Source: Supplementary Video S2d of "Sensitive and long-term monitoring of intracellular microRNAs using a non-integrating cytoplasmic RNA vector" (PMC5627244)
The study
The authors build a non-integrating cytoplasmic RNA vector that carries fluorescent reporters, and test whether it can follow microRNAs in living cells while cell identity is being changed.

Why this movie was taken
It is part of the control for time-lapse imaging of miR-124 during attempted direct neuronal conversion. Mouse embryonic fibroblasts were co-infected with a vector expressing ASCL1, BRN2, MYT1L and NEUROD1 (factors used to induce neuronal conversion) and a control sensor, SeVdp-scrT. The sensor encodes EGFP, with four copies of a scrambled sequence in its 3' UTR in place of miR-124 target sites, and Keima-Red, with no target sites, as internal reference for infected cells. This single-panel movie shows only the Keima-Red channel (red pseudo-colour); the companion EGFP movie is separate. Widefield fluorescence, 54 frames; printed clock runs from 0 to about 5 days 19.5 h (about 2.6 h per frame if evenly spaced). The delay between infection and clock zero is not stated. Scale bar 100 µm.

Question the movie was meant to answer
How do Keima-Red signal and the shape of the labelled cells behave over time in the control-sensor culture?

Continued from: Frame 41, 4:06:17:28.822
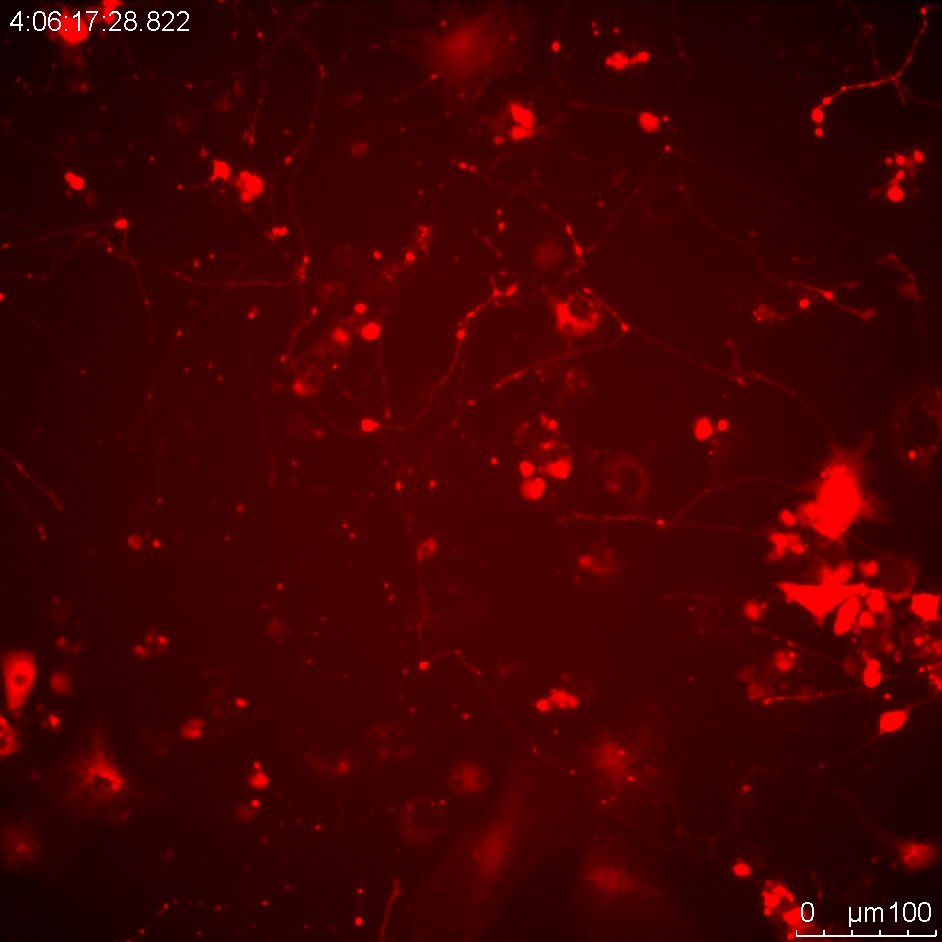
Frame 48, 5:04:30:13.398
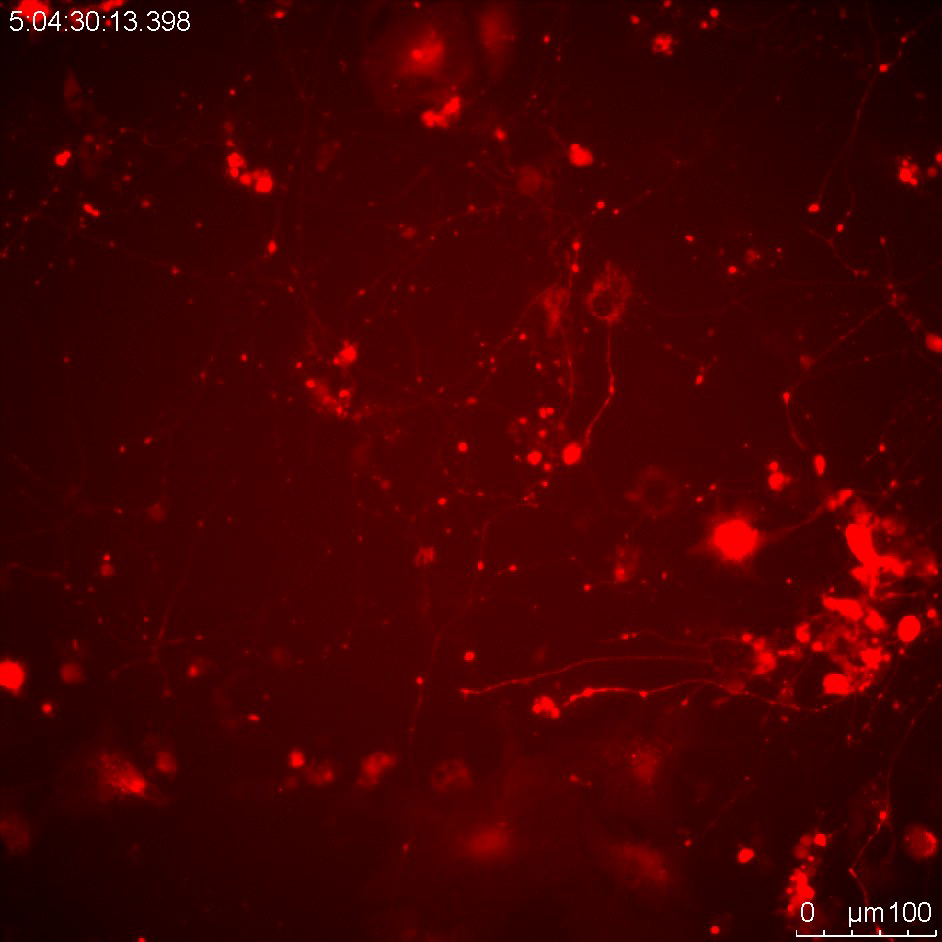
The infected culture is still rebuilding its fibre network rather than keeping it. The upper-right beaded fibre I called stabilised shortened into a chain of beads ending in a bright ball, and by about 4:19 only the ball remained, resembling a retraction bulb, so its stability was temporary. The fibre growing from the crowded right-hand cells also faded, and the looping central fibres broke into rows of beads, probably cytoskeletal breakdown.

New processes then grew. Between 4:21 and now, two fibres, each nearly 200 µm long, appeared from beside that same crowd. If they grew continuously, they advanced at least 25 µm/h, in the range of earlier tips. They run roughly parallel, perhaps sharing a substrate, but their somata are hidden. Near the lower right edge, a fibre that had entered by about 60 µm at 4:21 has since run roughly 140 µm farther, turning on the way and reaching the field's edge, about 20 µm/h.

One large cell apparently pushed out a broad protrusion, then moved about 60 µm out of the crowd and rounded, leaving a thin tail behind: fibroblast-like migration, not neurite growth. Keima-Red stays intense in intact somata and fills the new fibres.

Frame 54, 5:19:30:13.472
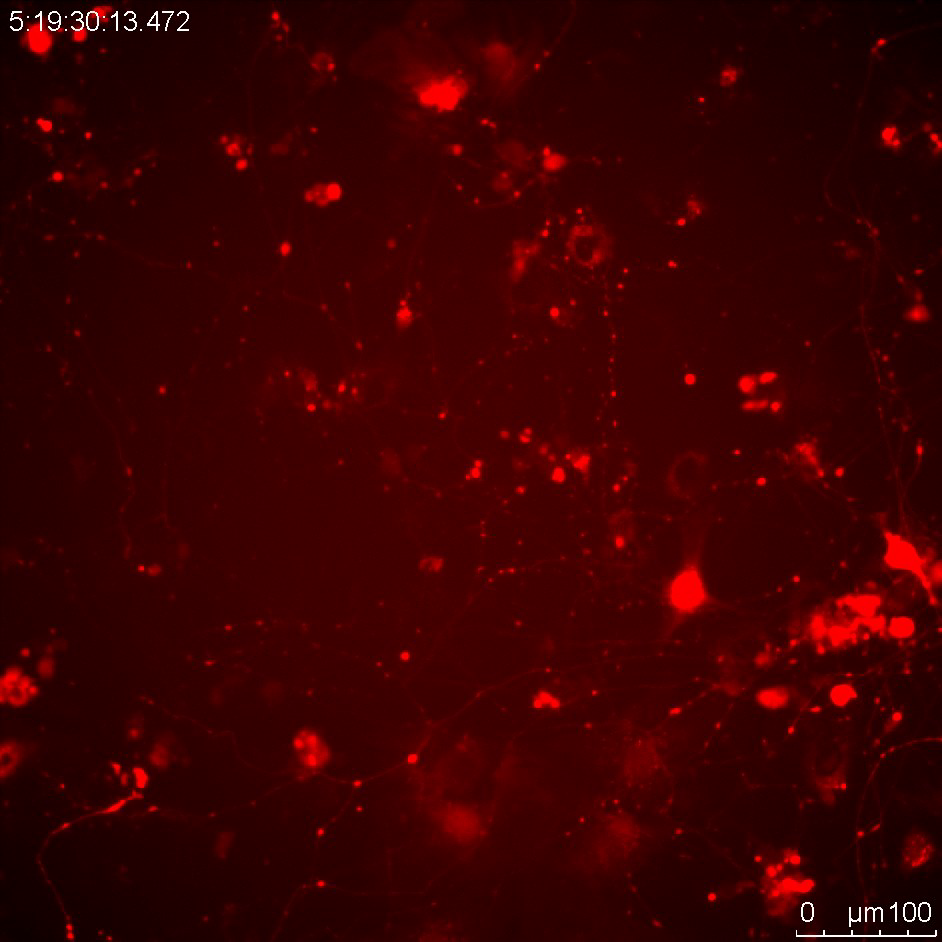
The infected cells' fibres continued to grow and turn, and two of them met. In the first 2.5 h the two parallel fibres from the right-hand crowd advanced roughly 65 and 110 µm (about 25 and 43 µm/h), the second bending sharply downward behind a thick, bright end. In the next 2.5 h each covered another 110–130 µm along curved paths that converged, and by about 5:09 their splayed tips touched. That supports growth-cone steering, perhaps with attraction or adhesion between the tips, though contact does not show a synapse. By 5:12 a bright segment had left the field from the junction. Behind the tips the shafts became dim and beaded, perhaps as cytoplasm spread along thinner tubes or began to degenerate. Late on, another process entered at lower left and extended about 80 µm in 2.5 h; its soma is unseen.

Loss continued: the smooth fibre beneath the ring-like cell became a row of beads, probably fragmentation. The large round cell lost its trailing tail, elongated and crawled about 50 µm, showing its rounding was temporary.

After 5.8 days, Keima-Red still fills surviving somata and new processes, so the reference outlasts repeated shape changes. In the companion EGFP movie, however, more than half of the bright bodies have little EGFP, so many are probably dead cells retaining Keima-Red. Neuronal identity remains unproven without markers or electrical recordings.

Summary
Sendai vector RNA, replicating in the cytoplasm, supplied infected fibroblasts with four neuronal factors and the sensor; Keima-Red, lacking miR-124 sites, filled cells and made their shapes visible. At time zero most labelled cells were compact, with a few spread, fibroblast-like ones. Over the first two days, processes grew and disappeared within hours: one reached about 270 µm and forked by 17.5 h, but fragmented after about 1 d 8 h, and another reached about 400 µm by 1 d 23.5 h before its soma moved into it. Such growth and branching probably involved actin-based exploration and microtubule extension, while some thin tails fitted fibroblast migration. From about 2 d, long beaded fibres became common. The clearest neuron-like cell appeared around 3 d 0 h, with two branched arms, then rounded by 3 d 13 h. Near 5 d 9.5 h two new fibre tips converged and touched. By 5 d 19.5 h, a fine fibre network crossed the field among much debris, and bright bodies had fallen from about 81 to 47. Outgrowth, remodelling and death therefore ran in parallel.

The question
Partly answered. Keima-Red persists for 5.8 days in surviving somata and fills new processes (3 d 0 h and last frames), so it outlasts shape change. It does not mark only living, expressing cells. In the companion EGFP movie of the same field, bright Keima-Red bodies with little EGFP rose from about 9% at the start to 46% by 1 d 6 h and 55% at the end; EGFP-rich bodies fell from 67 to 11. The scrambled sensor has no miR-124 sites, so this loss is unlikely to be miR-124 repression; EGFP breakdown or quenching in dead or engulfed cells is more likely. A low EGFP/Keima-Red ratio therefore needs a check for cell death. Saturation and changing background prevent measuring expression per cell. Shape moves from compact bodies toward long, branched, beaded fibres, clearest at 17.5 h, 3 d 0 h and the end, but individual forms rarely last. Neuronal identity and sensor specificity remain untested here; the latter needs ratios from matched living cells.

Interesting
1. *Processes rarely last.* Long fibres often became rows of beads before vanishing. This could be axon-like degeneration, incomplete conversion or light damage. I am fairly sure of the turnover, unsure of its cause. Test: label microtubules and TUJ1, reduce light exposure, and compare with vector lacking the four factors.

2. *Somata follow their processes.* Around 2 d 9 h and 3 d 8 h, cell bodies apparently moved into long processes, about 100 µm in 5 h and 60 µm in 7.5 h, as in migrating young neurons; elongated fibroblasts could look similar. Confidence is moderate, given the gaps between frames. Test: image nuclei and centrosomes every few minutes, with and without myosin II inhibition.

3. *Keima-Red outlives EGFP.* One round cell, if correctly matched, shrank and lost most of its EGFP within 2.5 h while its Keima-Red stayed bright, and a granular ring with a dark centre had almost no EGFP for over two days. Keima resists proteolysis in acidic compartments (PMC7279612), and fibroblasts can engulf dead cells (PMC6695441), so the rings may be lysosomes packed around a nucleus. Confidence is moderate for death or acidification, low for engulfment. Test: Keima's pH-dependent dual-excitation ratio, with LAMP1 and caspase-3 staining.

